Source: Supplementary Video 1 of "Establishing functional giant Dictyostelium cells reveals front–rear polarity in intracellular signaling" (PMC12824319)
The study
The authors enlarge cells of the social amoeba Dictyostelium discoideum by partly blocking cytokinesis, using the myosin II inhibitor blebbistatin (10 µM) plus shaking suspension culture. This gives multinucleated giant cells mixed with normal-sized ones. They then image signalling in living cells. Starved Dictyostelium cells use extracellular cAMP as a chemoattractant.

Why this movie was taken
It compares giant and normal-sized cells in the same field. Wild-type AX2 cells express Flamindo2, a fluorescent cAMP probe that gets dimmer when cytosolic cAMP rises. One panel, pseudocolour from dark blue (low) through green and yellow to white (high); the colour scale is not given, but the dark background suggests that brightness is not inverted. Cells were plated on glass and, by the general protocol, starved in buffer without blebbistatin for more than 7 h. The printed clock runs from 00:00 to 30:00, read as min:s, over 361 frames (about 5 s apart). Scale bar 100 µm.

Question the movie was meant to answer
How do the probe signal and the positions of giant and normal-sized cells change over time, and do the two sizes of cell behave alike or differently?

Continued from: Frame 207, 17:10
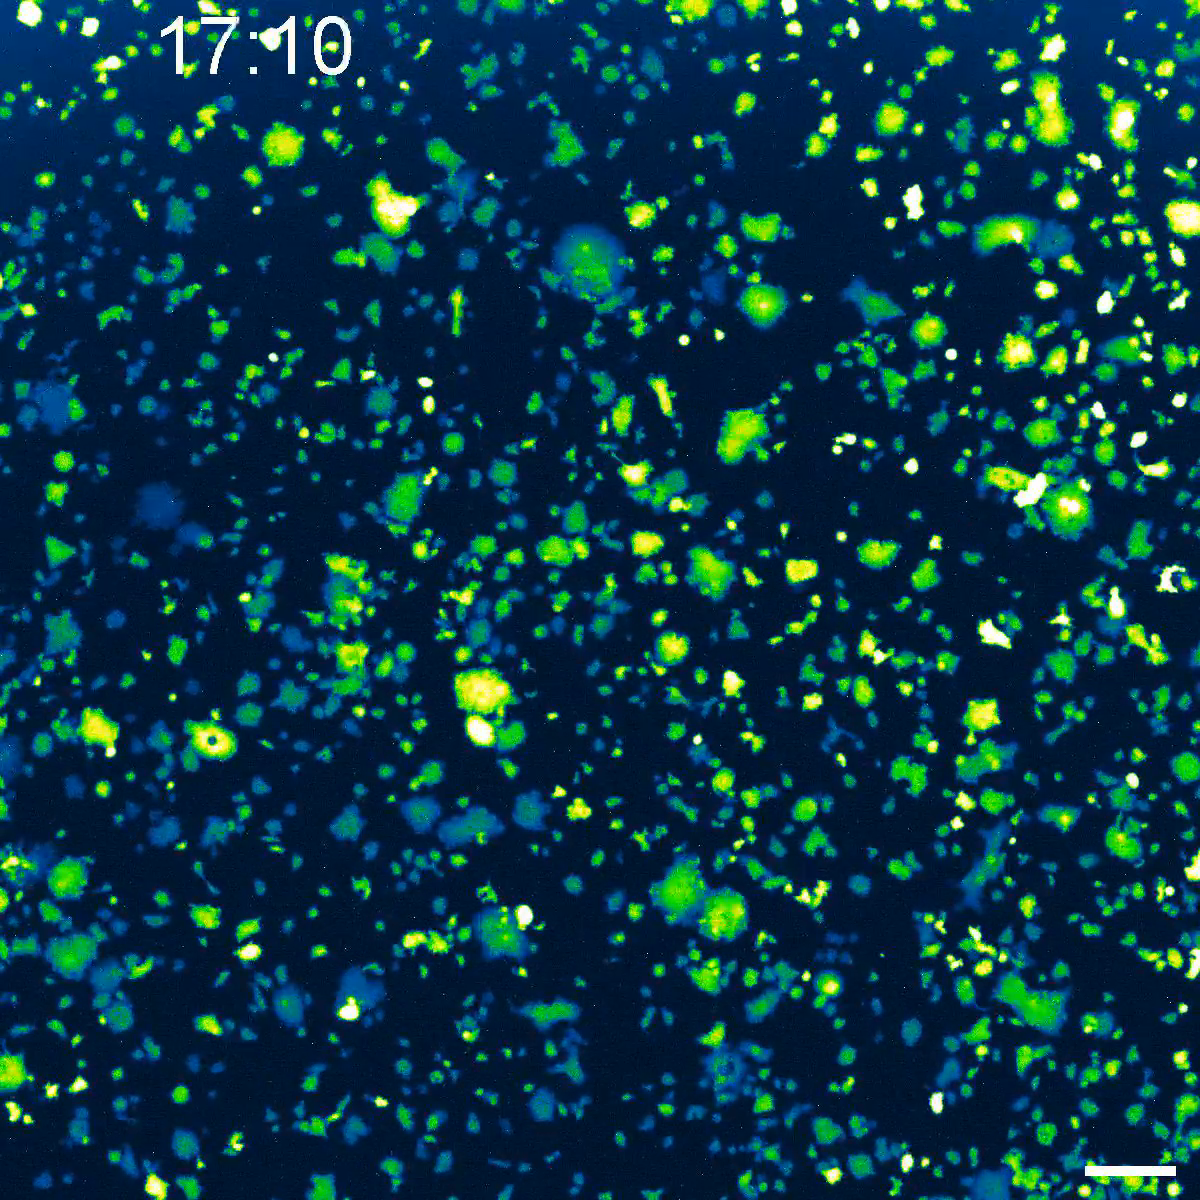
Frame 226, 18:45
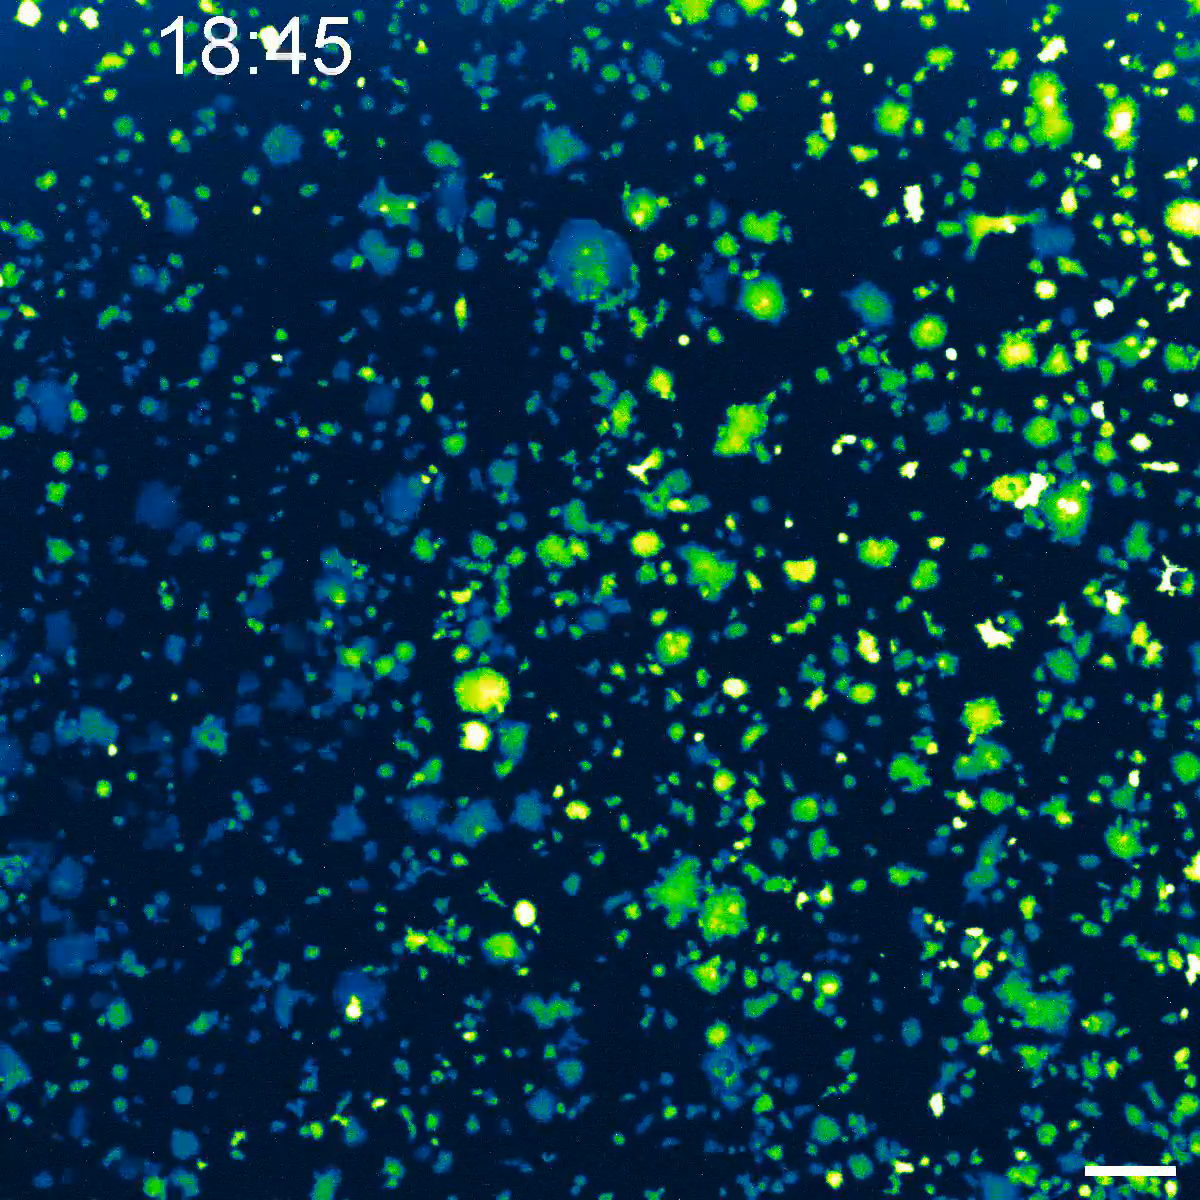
A third cAMP wave has entered from the same side as the first two, about nine minutes after the second, so giants and normal-sized cells there are excitable again. Between 17:40 and 18:00 giants near the entry margin lose Flamindo2 signal, as does one farther inward along the upper edge. The ring-shaped giant stays bright until 18:15 and is faint by 18:30, and a giant at the mid-field edge follows by 18:45. A giant low on the entry margin dims only by about 18:30, so the front is slanted or curved. Small cells fade alongside, and most of these giants hold their outline, favouring cAMP over flattening. The two touching mid-field giants remain bright, ahead of the front.

Remodelling continues ahead of the wave: the disc-shaped giant reaches roughly 90 µm with a scalloped, thin rim, probably from spreading, and the far-side crescent narrows back into a spindle. Neither size of cell shows net migration yet.

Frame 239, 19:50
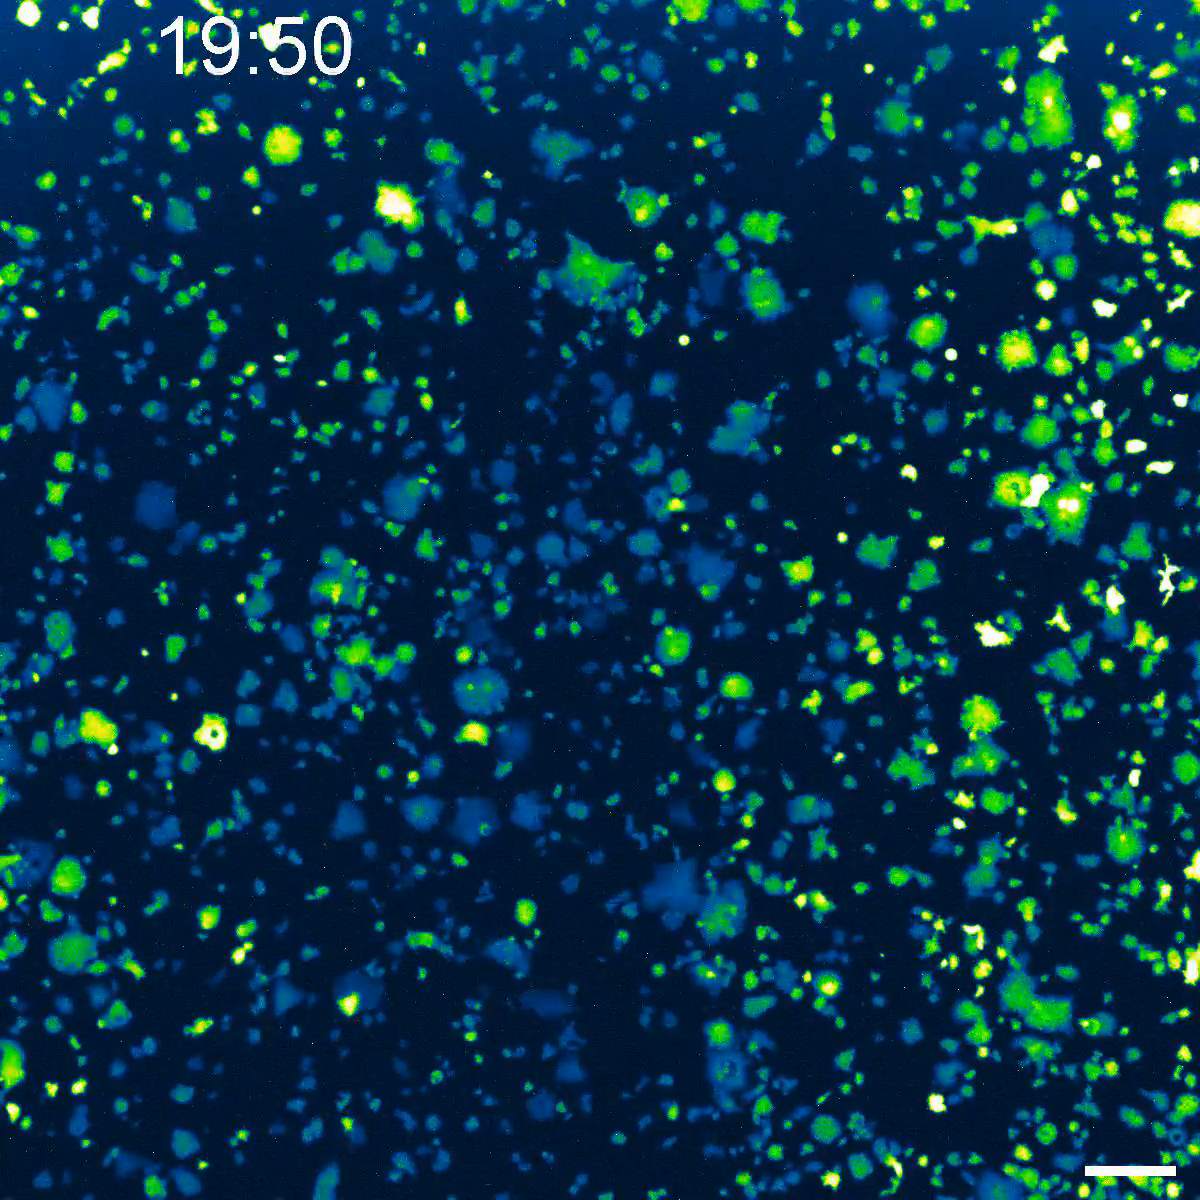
The third cAMP wave is sweeping through mid-field, recruiting giants and normal-sized cells together. A bright round giant loses most of its Flamindo2 signal between 18:45 and 19:05, and giants roughly 200–250 µm farther on follow by about 19:30–19:40. The front again moves at about 400 µm/min. Of the two touching giants, the one nearer the source is faint by 19:50 while its partner is only partly dimmed, supporting two separate cells responding in turn.

Behind the front, several entry-side giants recover by 19:20 and the ring-shaped giant by about 19:30, a minute after dimming, alongside some normal-sized cells. One giant also draws into a compact, bright body, so contraction probably adds to its recovery. The disc-shaped giant withdraws its thin rim from about 18:55–19:05, as the cells around it dim, leaving an angular body. It also drew in as the second wave passed and respread in between, which favours a cAMP-triggered contraction, although other giants collapse between waves. One mid-field giant stays fairly bright while its neighbours become faint, but loses part of its own signal too. Net migration remains slight.

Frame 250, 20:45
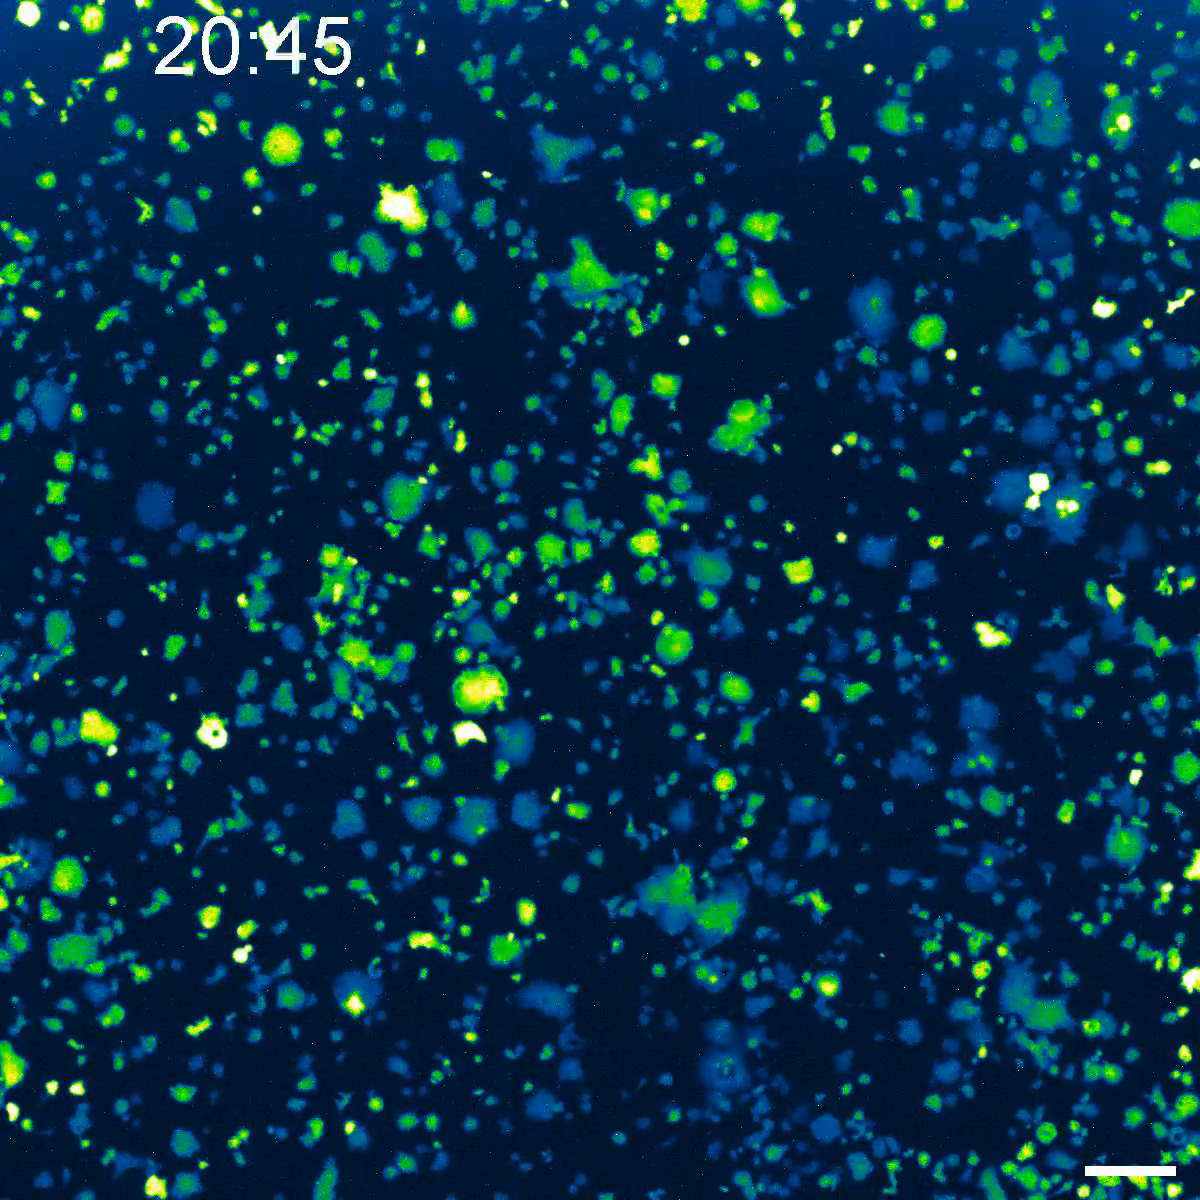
The third cAMP wave has reached the far side, where giants and normal-sized cells again respond in their places along its path, about nine minutes after the second. Two far-side giants lose most of their Flamindo2 signal between 20:00 and 20:20. Nearer the margin, the first of two adjacent giants dims by 20:25 and its partner by 20:35. Both keep their approximate outlines, favouring a cAMP rise over spreading. Very bright compact cells beside them barely change, but they saturate the display, so a response could be hidden.

Mid-field, the large round giant starts recovering by 10–15 s after 20:00 and is very bright by 20:35, roughly 75 s after dimming, while surrounding small cells brighten. The two touching giants also recover by 20:45, so large cytoplasm still shows no obvious lag in ending the pulse, presumably through cyclase adaptation and cAMP clearance. A few rounded giants never become faint, but those that can be followed lose part of their signal as the front passes, so their response is shallow rather than absent.

The former disc-shaped giant draws further into a pointed, brighter body, probably by contraction. Cells of neither size migrate appreciably.

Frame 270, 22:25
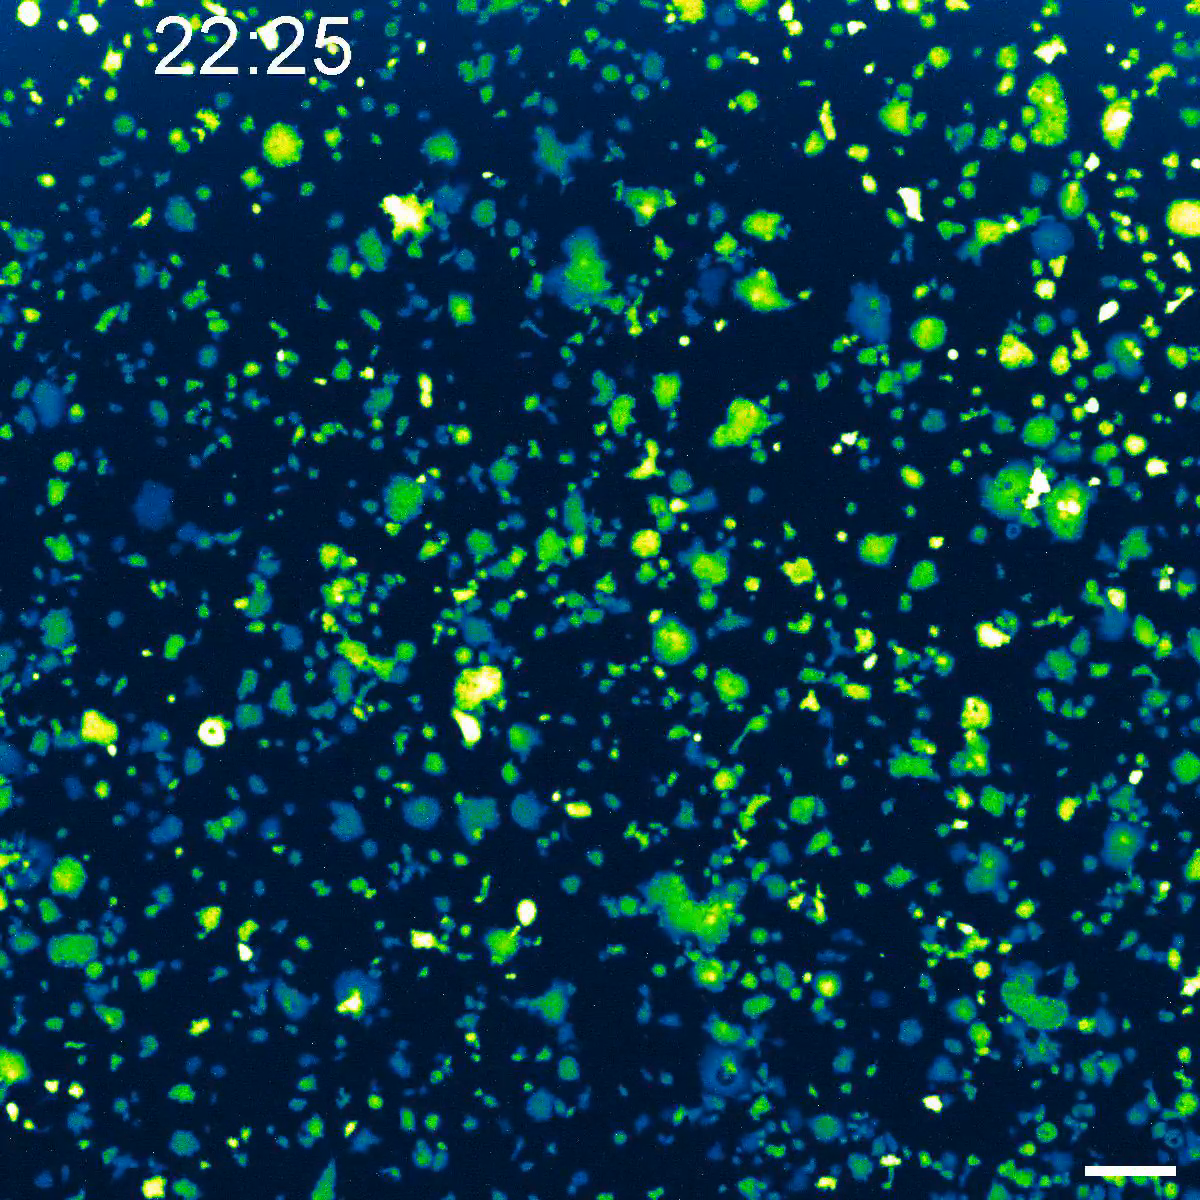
The far-side giants and normal-sized cells are ending their third cAMP pulse, broadly in the order the wave reached them. Flamindo2 signal returns in a tall giant near the upper far side by 21:20. A cluster of smaller giants brightens by 21:35–21:50 along with nearby small cells, and a round giant close by follows by about 22:10. Between the two adjacent giants, the one farther from the source recovers by 21:20 and its partner by 21:35, the reverse of their dimming order. Pulse length therefore varies between giants, perhaps with receptor number, adaptation rate or phosphodiesterase activity. A giant near the lower far margin, bright at 20:45, fades by about 21:10 as the front passes, but remains dim at 22:25 after nearby cells have recovered. It looks broader as well, so spreading probably prolongs its dimness.

Two broad giants stay faint while their neighbours recover, favouring low probe level or thin spreading over prolonged cAMP. One far-side giant narrows as it brightens, so contraction probably contributes. The former disc-shaped giant loses its point and rounds up.

As with the second wave, cells from normal size up to about 30 µm across have stepped on average only about 1 µm toward the source as the front crossed them, and giants show no larger shift that can be told from their shape changes. No streams form.

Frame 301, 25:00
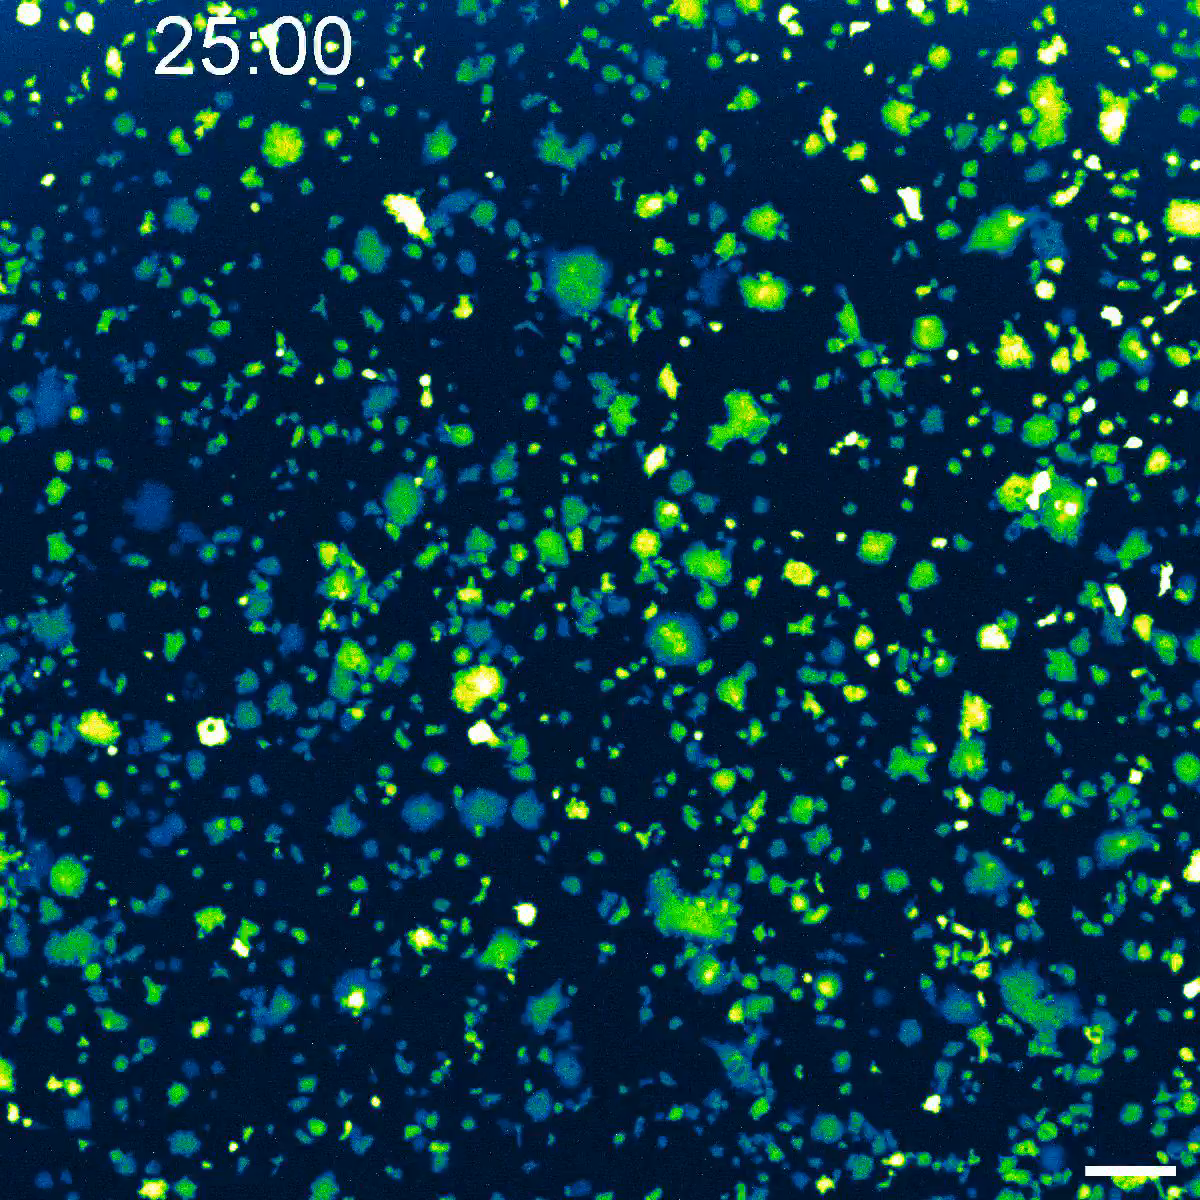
The population is quiet again after the third cAMP wave. No dimming front enters by 25:00, and most giants and normal-sized cells hold their recovered Flamindo2 signal. With pulses about nine minutes apart, the next is not due until roughly 26:30–27:00, so the cells are presumably still resensitising or waiting.

Giants remodel individually meanwhile. One broad, faint far-side giant draws in from about 22:50 and is a narrow, brighter spindle by 23:15, while its neighbours barely change. Contraction and loss of its spread edges explain this better than falling cAMP, so thin spreading, more than low probe level, probably kept it faint. The one of the two adjacent giants nearer the waves' source contracts and brightens between about 24:10 and 24:35, without its partner following. Other giants spread instead: one mid-field giant gains a thin, dim rim around its bright centre, and another smooths from an irregular outline into a disc. Cells of both sizes shift only locally, with no streams.

